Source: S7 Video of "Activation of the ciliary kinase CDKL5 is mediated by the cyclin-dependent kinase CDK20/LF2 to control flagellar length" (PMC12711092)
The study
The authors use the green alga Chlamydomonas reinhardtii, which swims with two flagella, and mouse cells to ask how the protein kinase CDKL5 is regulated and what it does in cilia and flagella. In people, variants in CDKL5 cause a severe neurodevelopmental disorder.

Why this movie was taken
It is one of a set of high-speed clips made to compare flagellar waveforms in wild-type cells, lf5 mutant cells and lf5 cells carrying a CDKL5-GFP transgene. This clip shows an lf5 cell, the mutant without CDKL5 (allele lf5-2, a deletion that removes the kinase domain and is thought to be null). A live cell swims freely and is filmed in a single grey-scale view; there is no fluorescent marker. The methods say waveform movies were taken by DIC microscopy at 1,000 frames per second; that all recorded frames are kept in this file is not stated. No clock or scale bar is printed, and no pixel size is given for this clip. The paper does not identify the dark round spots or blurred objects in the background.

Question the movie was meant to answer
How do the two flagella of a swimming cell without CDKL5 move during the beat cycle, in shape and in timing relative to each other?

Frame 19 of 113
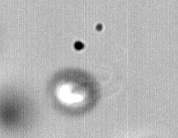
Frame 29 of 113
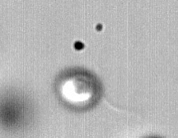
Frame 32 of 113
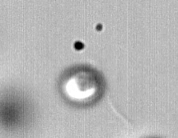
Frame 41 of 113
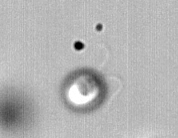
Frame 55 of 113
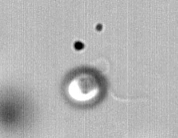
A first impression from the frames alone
A slow phase slip fills almost the whole clip: the partner makes five beats to the oar's four, passing through antiphase. Frames show nearly joint recovery onsets near 14-17, a partner lead near 33-39, near-antiphase at 55-76, and nearly joint recovery again near 108-110. Partner onsets are near 33, 53, 71 and 90; oar onsets are near 39, 61 and 84. Established: wild-type cells also insert extra beats in slips. The drift looks gradual, spread over about four oar beats, with only short near-synchronous stretches at each end. Inference: this cell may be weakly coupled or running at two intrinsic rates, with the final breaststroke only a passing alignment and not a locked state. No link to CDKL5 follows from one cell.

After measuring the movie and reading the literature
Mutant alga's two flagella beat five to four
In one clip of one swimming alga lacking the kinase CDKL5, one flagellum makes five beats while the other makes about four, so the pair slides out of step over several beats and nearly back again; this is an example of the lost synchrony the paper already reports.

A swimming Chlamydomonas normally pulls itself along with two flagella beating together. In this lf5 cell they do not. Read frame by frame, the lower right flagellum, the "oar", starts recovery near frames 14, 39, 62, 85 and 109; the upper "partner" near 15.5, 33.5, 52.5, 70.5, 90 and 109.5. That is five partner beats to four oar beats. Tip uncurling gives a similar ratio, and an automatic kymograph detector finds five partner strokes within four oar cycles. The ratio is softer than the count, between 1.14 and about 1.3. The first partner onset is inferred, because the flagellum is then out of focus.

The decisive test of the first reader's interpretation, phase records lasting seconds, cannot be run on a clip this short. The check that can be run, whether the drift is uniform, came out mixed. Eye-read onsets advance evenly, by about 0.23 cycle per beat, unlike a nearly locked pair. Uncurling steps shrink from 0.34 to 0.16, and the detector shows the partner's last beat slowing to 22.5 frames, close to the oar's 23; in two pairings the last step is even negative. Late slowing is what relocking would give. The clip ends there. So drift and multi-beat slip are both open, at about 55% and 40%.

Extra beats are also seen by eye in lf5 movies S5 and S6 but not S8, so in three of four lf5 cells, with the 5:4 ratio in one. They are absent in the one rescued clip over all 178 frames, and in the one wild-type clip as far as it can be read. The authors chose these clips, so they give no rates.

The source paper reports the main fact: lf5 flagella are out of synchrony in about half of beat cycles, with this video cited and the percentage in Fig 2E. S3 Fig and the rebuttals add nothing on phase. The dynamics are known too: flagellar pairs with about 15% mismatch drift past brief synchrony, and wild-type slips last a variable whole number of beats.

What is seen is a 5:4 gain with a passage through antiphase, in one cell. What is untested is coupling, intrinsic rates and cause. The lf5-2 deletion also removes two neighbouring genes, so no link to CDKL5 follows. What is left as new is only a beat-by-beat description of a known kind of event.

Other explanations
1. Multi-beat slip between locked states, about 40%. For: near-joint recovery near 14-16 and 109-110; late slowing in uncurling and detector; wild-type slips end after a variable whole number of beats. Against: eye onsets show no slowing; wild-type slips show a larger frequency jump, 82 versus 59 Hz.
2. Miscounted, folded or swapped flagella, about 3%. Against: both seen at once in many frames. The first partner beat is the least secure; without it the count is four partner intervals from 33.5 to 109.5, against 70 frames for three oar intervals from 39 to 109: still different mean periods (19.0 versus 23.3 frames; from the a check events).
3. Dropped or spliced frames, about 1%. Against: no duplicates, smooth motion, and both flagella share every frame.
4. Causes of different rates (unequal length, basal coupling, cis/trans difference, calcium or light, surface contact): none tested; no eyespot is identified, so cis and trans are unassigned.

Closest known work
Nearest: PMC8323821 (opened, passages): freely swimming isolated flagellar pairs with ~15% rate mismatch pass through brief synchrony with linear phase drift; it cites intact cells asynchronous at 10-30% mismatch. Same: kind of dynamics and size of mismatch. Differs: isolated apparatus, not lf5.
PMC12711092 (source, opened): same clip, asynchrony reported; no drift or ratio.
PMC3973360 (opened, passages): wild-type slips of a variable whole number of beats, and drifts.
PMC7616080 (opened, passages): ptx1 antiphase locking; wild-type drifts as a tilted potential without minima.
PMC13505981 (opened, passages): cyb5d1 mutants with more slip and antiphase states.
PMC11098555 (opened, passages): cis and trans intrinsic rates modelled as 45 and 65 Hz.
PMC12709253 (opened, passages): long lf4 axonemes; rate independent of length; no two-flagella synchrony in passages read.
Left as new: only the beat-by-beat description of this one lf5 cell.

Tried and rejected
Measurements that did not support or went against the reading: sector autocorrelation gave overlapping periods (oar 22, partner 21; early partner peak 25), probably body halo. Detector ratio 1.14 is below the eye ratio; its oar power-stroke hits are irregular, missing a late hit at one angle and adding recovery hits. Late partner slowing. S8 shows no gain. Median background subtraction left ghosts. The high-gain sheet saturated. An earlier statement of "nearly uniform drift" was narrowed after a check.

